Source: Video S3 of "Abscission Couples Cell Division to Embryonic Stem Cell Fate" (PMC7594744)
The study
The authors use cultured mouse embryonic stem (ES) cells to ask how cell division, including its last step, the physical separation of sister cells (abscission), relates to exit from naive pluripotency.

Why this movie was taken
It is a photobleaching test on naive ES cells transfected with EGFP, which fills the cytoplasm, and plated on laminin. Single panel, one Z plane. Colour is GFP intensity in a 'fire' scale (colour bar 719 to 2789; dark purple low, yellow-white high). The two upper cells are sisters joined by a bridge, identified with a tubulin dye not shown here; the lower cell is presumably the unconnected neighbour. A 405 nm laser bleaches most of the cytoplasm of one sister, the right-hand one if these are the cells of Figure 4B, as seems likely. One frame is 11.1 s before the bleach, then one every 1.1 s; no clock is printed. The caption says spinning disk, the methods a laser scanning confocal. Scale bar 10 µm.

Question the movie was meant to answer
After one cell is bleached, what happens to GFP intensity over time in each of the three cells?

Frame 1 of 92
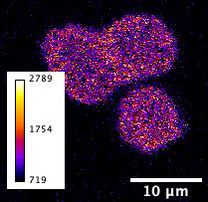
These are three mouse ES cells filled with EGFP, a soluble protein of about 27 kDa that is small enough to diffuse through the cytosol and slip through nuclear pores, but cannot cross an intact plasma membrane. The upper two are sisters. After the cleavage furrow closes, sisters stay joined by a narrow, microtubule-filled bridge around the midbody until, as known from other animal cells, ESCRT-III filaments help sever it at abscission.

A tubulin-positive bridge could still be an open channel or could already be sealed, so the bleach tests continuity. If the cytoplasm is shared, the bleached sister should regain GFP while its partner loses it, and the lower cell should report only imaging loss and drift. Mixing within one cell should take seconds, whereas exchange through a thin bridge should be slower.

Before the bleach, all three cells glow at broadly similar levels, with pixel noise hiding any small differences, so there is no obvious GFP imbalance between the sisters. The sisters press together over a broad contact with no clear dark boundary, but in one optical plane this shows apposition, not continuity, and the bridge itself is not distinguishable. A dark gap separates the lower cell from them, consistent with an unconnected neighbour.

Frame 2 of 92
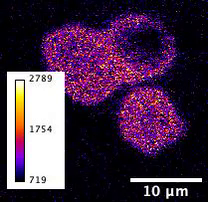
The right-hand sister has lost EGFP fluorescence from most of its interior, confirming it as the bleach target. The 405 nm light has probably destroyed its fluorophores rather than removed protein. A dark zone about 6 µm wide, deepest toward the side away from its sister, lies inside a still-fluorescent rim.

That pattern is informative because free cytosolic GFP typically spreads several micrometres within about a second. Either this frame caught the cell before mixing finished, or part of the dark zone is bleached nucleus, which GFP re-enters more slowly through nuclear pores. The nucleus was not visible beforehand, so this is a guess. The rim may be unbleached cytoplasm, already redistributed GFP, or both.

The left sister and lower neighbour show no clear loss, so the bleach was largely confined to its target. The dark zone fades gradually toward the sister, but one post-bleach frame cannot separate mixing within the cell from flow through a bridge.

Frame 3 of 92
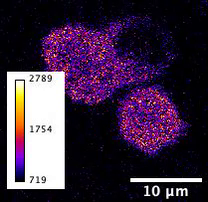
The right-hand sister has lost much more EGFP fluorescence instead of recovering. Its rim, still bright a frame ago, is now nearly dark on the far side, and its centre has darkened further. Mixing alone would move rim GFP inward and raise the centre, so fluorophores were probably still being destroyed, with mobile GFP diffusing into the laser's path. The previous frame therefore probably caught the bleach under way, and the dark zone by itself does not have to be a nucleus.

The left sister now carries a slope of EGFP pointing toward the bleached cell: its far end has hardly changed, while cytoplasm by the contact has lost roughly a third of its signal in about a second. The remaining GFP of the bleached cell continues that slope along its lower edge. This is what drainage through an open bridge would give, but stray bleaching light also weakens with distance, so one frame cannot separate them.

The lower neighbour is not perfectly steady either. It dims by about a sixth from the previous frame, so some loss affects every cell, and only the larger drop near the contact counts toward exchange.

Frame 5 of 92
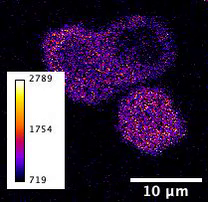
The bleached sister is now regaining EGFP, so the laser has probably stopped and fluorescent protein is spreading back through its cytoplasm. Within about 2 s its rim roughly doubles in signal, brightest along the edges leading away from the left sister and weaker around the far side, while a core several micrometres wide remains dark. That lag makes a bleached nucleus, refilling slowly through its pores, plausible, though no nuclear marker confirms it.

The left sister loses about a fifth of its cytoplasmic signal over the same interval, now including areas well away from the contact, and stays brightest at its far edge. The lower cell loses less than a tenth, so imaging loss alone cannot explain this. Paired loss and gain, with the donor's slope still pointing toward the contact, favour GFP draining down its gradient through an open bridge. Unbleached GFP within the bleached cell, including above and below this plane, may add to the recovery but would not dim the sister. Exchange this fast suggests a fairly wide or short channel, though the bridge itself is not resolved.

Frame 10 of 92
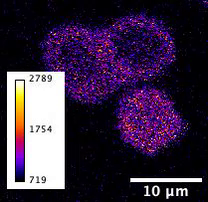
The two sisters are bringing their cytoplasmic EGFP toward a common level, as expected if an open bridge still joins them. Over about 5.5 s the bleached cell's rim fills in all the way around, and by the end its far side is roughly as bright as much of the left sister's cytoplasm. The left sister dims further, while the lower neighbour loses little and now outshines both, so the pair is sharing a depleted pool that the neighbour does not feed.

The bleached cell's core brightens only slightly and keeps a rounded edge against the refilled rim. Two recovery rates strengthen the case for a bleached nucleus, with GFP re-entering through pores more slowly than it crosses cytoplasm.

A faint dim patch also emerges inside the left sister. If that is its nucleus, simple drainage does not explain it, since nuclear GFP should leave last; stray bleaching or a small focus shift could contribute.

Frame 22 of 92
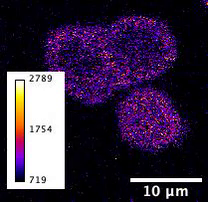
The sisters' cytoplasms now seem close to balanced, so net EGFP flow through the presumed bridge has probably almost stopped. Over about 13 s, the rim of the bleached cell and the outer cytoplasm of its partner stay at similar levels, with no lasting slope from one sister to the other. The lower neighbour remains somewhat brighter, as expected if the pair shares a depleted pool it cannot replenish.

What continues is slower: the bleached cell's core gains a little signal and its edge softens, yet it stays dimmer than the rim. This fits gradual nuclear entry of GFP through pores, although the core's identity remains unproven.

The left sister's dim patch persists and becomes clearer. That weakens my stray-bleaching idea, since a one-time loss should be deepest at first and then refill. A nucleus or GFP-excluding organelle shifting into the optical plane is more likely, but unconfirmed.

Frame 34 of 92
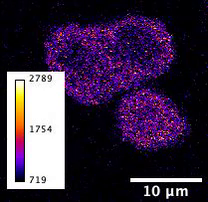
The sisters' cytoplasms have settled on a shared plateau, with no visible net EGFP flow between them. For another 13 s or so, the bleached cell's rim and its partner's outer cytoplasm stay at matching levels, neither pulling ahead beyond the pixel noise. The lower neighbour stays slightly brighter and nearly steady, so imaging loss is small. With the pair's fluorophores partly destroyed, only new EGFP synthesis and maturation could restore the starting level, and that normally takes many minutes or longer.

The bleached cell's core remains dimmer than its rim, with no clear further gain, so nuclear entry, if that is what limits it, is slow. The neighbour shows no comparable core in this plane, which, with the even glow before bleaching, suggests that the core is a trace of the bleach rather than normal EGFP exclusion. The left sister's dim patch also persists and is still unexplained.

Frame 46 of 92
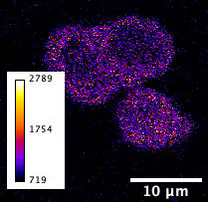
The sisters hold their shared plateau for another 13 s or so, with no visible net EGFP flow between them. Balanced levels no longer test the bridge, because an open channel and one that had just closed would look the same. The bleached cell's core is still clearly dimmer than its rim almost 50 s after the bleach, having gained only slightly. That is compatible with GFP passing slowly through nuclear pores: in HeLa cells, EGFP took up to about 5 min to re-equilibrate into a bleached nucleus (PMC2843706).

The lower neighbour is what changes. A small point on its side facing away from the pair, present since the start, swells into a blunt, EGFP-filled bulge about 3 µm wide, although it advances by less than half a micrometre. This is probably an actin-driven protrusion or a bleb, but cytoplasmic GFP cannot tell them apart. The neighbour also comes close to the sisters, with the dark gap narrowing at one spot, yet it stays at least as bright as they are. Close apposition therefore produces no abrupt loss of its EGFP like the sister's early drop.

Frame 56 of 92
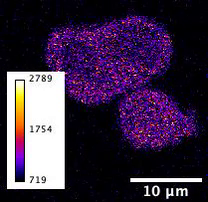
The bleached sister's core is gaining EGFP, about a minute after the bleach. Over these 11 s or so it brightens by about a fifth while its rim does not, so its contrast falls from about 30% to 20% below the rim and its edge softens. If the core is the nucleus, this is what slow GFP entry through nuclear pores would give, though a shift of the cell in the plane could contribute. Before the bleach this region was already slightly dimmer than the surrounding cytoplasm, so part of what remains may be GFP-poor volume rather than bleaching. The left sister's dim patch persists and brightens much less, so it is now the dimmer of the two.

The sisters' cytoplasms stay close to each other, and the neighbour is now hardly brighter than they are.

The neighbour's protrusion now looks more like a knob, about 2 µm long and 3 µm wide, set off from the cell body by a shallow indentation on one side. That shape leans toward a bleb, in which cortical pressure pushes cytoplasm into detached membrane, but without a membrane or actin marker this is a guess.

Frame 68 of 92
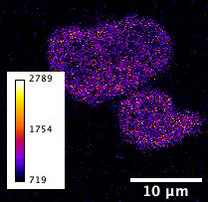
The sisters hold their shared plateau more than 70 s after the bleach. Their cytoplasmic EGFP stays within about 10% of each other, and the neighbour is at about the same level. The bleached cell's core is still somewhat dimmer than its rim, with little further gain, so any remaining nuclear entry is hard to see over these 13 s. The left sister's patch, by contrast, is slowly filling in.

The unconnected neighbour is still changing shape. Its knob grows outward to roughly 3.5 µm long and 3.5 µm wide, advancing at about 3 µm per minute, while the notch on one side of its base deepens. The other side runs smoothly into the cell body, so the base is broad rather than pinched. The lobe glows about as brightly as the body, so cytoplasm and soluble GFP probably flow freely into it. The rounded tip and notch still allow a bleb, but in other cells blebs usually stop expanding within 10 to 30 s and then retract over 1 to 2 min (PMC4632591), and this one has been extending for about that long or more. That makes my bleb reading less secure; a slower, actin-supported lobe is also possible.

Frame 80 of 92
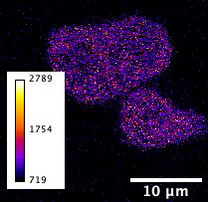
The unconnected neighbour is reshaping its protrusion from a knob into a broad, tapering extension. Over about 13 s the notch beside its base opens out, the cell body's shoulder slopes into it, and the tip lengthens to the edge of the image, so its full length is no longer visible. EGFP fills it throughout, as expected if cytoplasm is continuous with the cell body. The loss of the notched, knob-like outline, together with roughly 40 s of extension without retraction, shifts my reading away from a bleb and toward an actin-supported protrusion, perhaps gripping the laminin. A bleb whose base has widened remains possible without an actin or membrane marker.

The sisters' cytoplasmic EGFP stays matched about 85 s after the bleach. The bleached core is only slightly dimmer than its rim, about as it was before the bleach, which fits a nucleus that has largely re-equilibrated. The left sister's dim patch is also filling in, slowly and over the same period, as a second GFP-depleted nucleus would. The neighbour dims only slightly as it changes shape, so it still serves as a control, though a rough one, since shape and focus also affect brightness in a single plane.

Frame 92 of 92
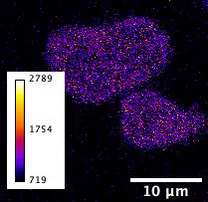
The sisters end the movie at their shared plateau, about 100 s after the bleach, with cytoplasmic EGFP still matched between them and no new net flow visible. The bleached core is back near its pre-bleach contrast with the rim, only slightly dimmer. The left sister's patch is fainter than in mid-movie but still a little deeper than the core. Chromatin does not exclude free EGFP in other cells (PMC2660426), so if the patch is a nucleus its deficit should be temporary, but why it formed is not settled here.

The lower neighbour is now less than about 10% brighter than the pair and keeps its tapering, EGFP-filled extension, whose tip is still cut off by the image edge. Its persistence favours a supported protrusion over a transient bleb, though no actin marker confirms this. The dark gap between neighbour and sisters is now clearer, consistent with separate cytoplasms.

Over the whole movie, the early steps carry the evidence. One sister lost signal much faster than the neighbour while the other recovered, which best fits an open cytoplasmic bridge, so abscission was probably incomplete at the time of bleaching. The neighbour dimmed too, so the end levels alone would not distinguish connected from unconnected cells, and the later plateau cannot show whether the bridge has since closed.

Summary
Two mouse ES sisters appear to share one cytoplasm through a bridge not yet cut by abscission, so soluble EGFP diffuses down its gradient between them. Before the bleach, all three cells glow similarly. The right-hand sister loses most of its EGFP fluorescence by about 1 s after the first post-bleach frame, probably because the laser was still destroying fluorophores. At that moment the left sister's EGFP slopes down toward the contact; by about 6 s that slope has largely gone. The bleached cell's rim refills with a time constant of a few seconds while its partner dims, and the two cytoplasms nearly match by about 10 s. They then stay within about 10% of each other to about 99 s. In this plane the pair's total signal is roughly halved by about 2 s and then nearly constant, as expected if a depleted pool is being shared out.

The bleached core fills more slowly, regaining about its pre-bleach contrast with the rim by about 80 s, as expected if it is a nucleus that EGFP enters through pores. From about 40 s, the lower cell enlarges a small point into a protrusion filled with EGFP.

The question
Levels here are signal above the lower end of the intensity scale, so true fractional losses are probably smaller. The target falls sharply: its rim drops to about a fifth of its starting level, then recovers to about 60% within roughly 20 s. Its sister falls by about 40% in the first 6 s, as the target recovers, and both settle at a similar, reduced level. The unconnected cell falls by about 15% in those 6 s and by 25 to 30% within about 12 s, then drifts slowly down to about 40% below its start. It ends less than about 10% brighter than the pair. Frames 1, 3, 5 and 10 show the exchange; frames 22 to 92 show the plateau.

The movie answers the direction of change clearly. It answers only partly why: the sister's faster early loss, its slope toward the contact and the paired gain favour an open bridge, but mixing within the target, stray bleaching and single-plane focus shifts could contribute. The bridge itself is not visible, and the plateau cannot show whether it later closed.

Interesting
1. Exchange within seconds is fast for a thin midbody bridge. Assuming EGFP diffuses at about 20 µm²/s and the cells are about 10 µm spheres, my rough estimate needs an opening of about 2 to 4 µm if it is very short; a bridge 1 µm wide and several micrometres long should take about a minute or more. Either the opening is wide, or stray bleaching and GFP from outside the plane exaggerate the speed. Bleaching pairs with the bridge already cut, and imaging whole volumes, would separate these.

2. The bleached core recovers over tens of seconds, the rim within about 10 s. This could report slow nuclear entry (moderately sure). EGFP re-equilibrates into bleached HeLa nuclei within about 5 min (PMC2843706). A nuclear marker and bleaching of the nucleus alone would test it.

3. The left sister shows a rounded dim patch, about 5 µm across, that deepens to about half of its cytoplasm's level by about 20 s and then slowly refills. Its size and refilling suggest a nucleus that lost fluorescence to stray light, but a single stray bleach should be deepest at once, so a focus shift may contribute. Drainage alone should leave a nucleus brighter than its cytoplasm, so I am unsure. Z-stacks with a DNA dye, plus a bleach aimed at empty medium beside the cell, would separate these.

4. The neighbour's protrusion changes from a blunt point to a knob notched on one side, then a broad extension reaching the image edge, over about 45 s, advancing at about 3 µm per minute. The extension is clear; its mechanism is not. It could be an actin-supported protrusion or a bleb that became stabilised, perhaps in response to light. Actin and membrane reporters, Arp2/3 or myosin inhibitors, and unbleached controls would help.

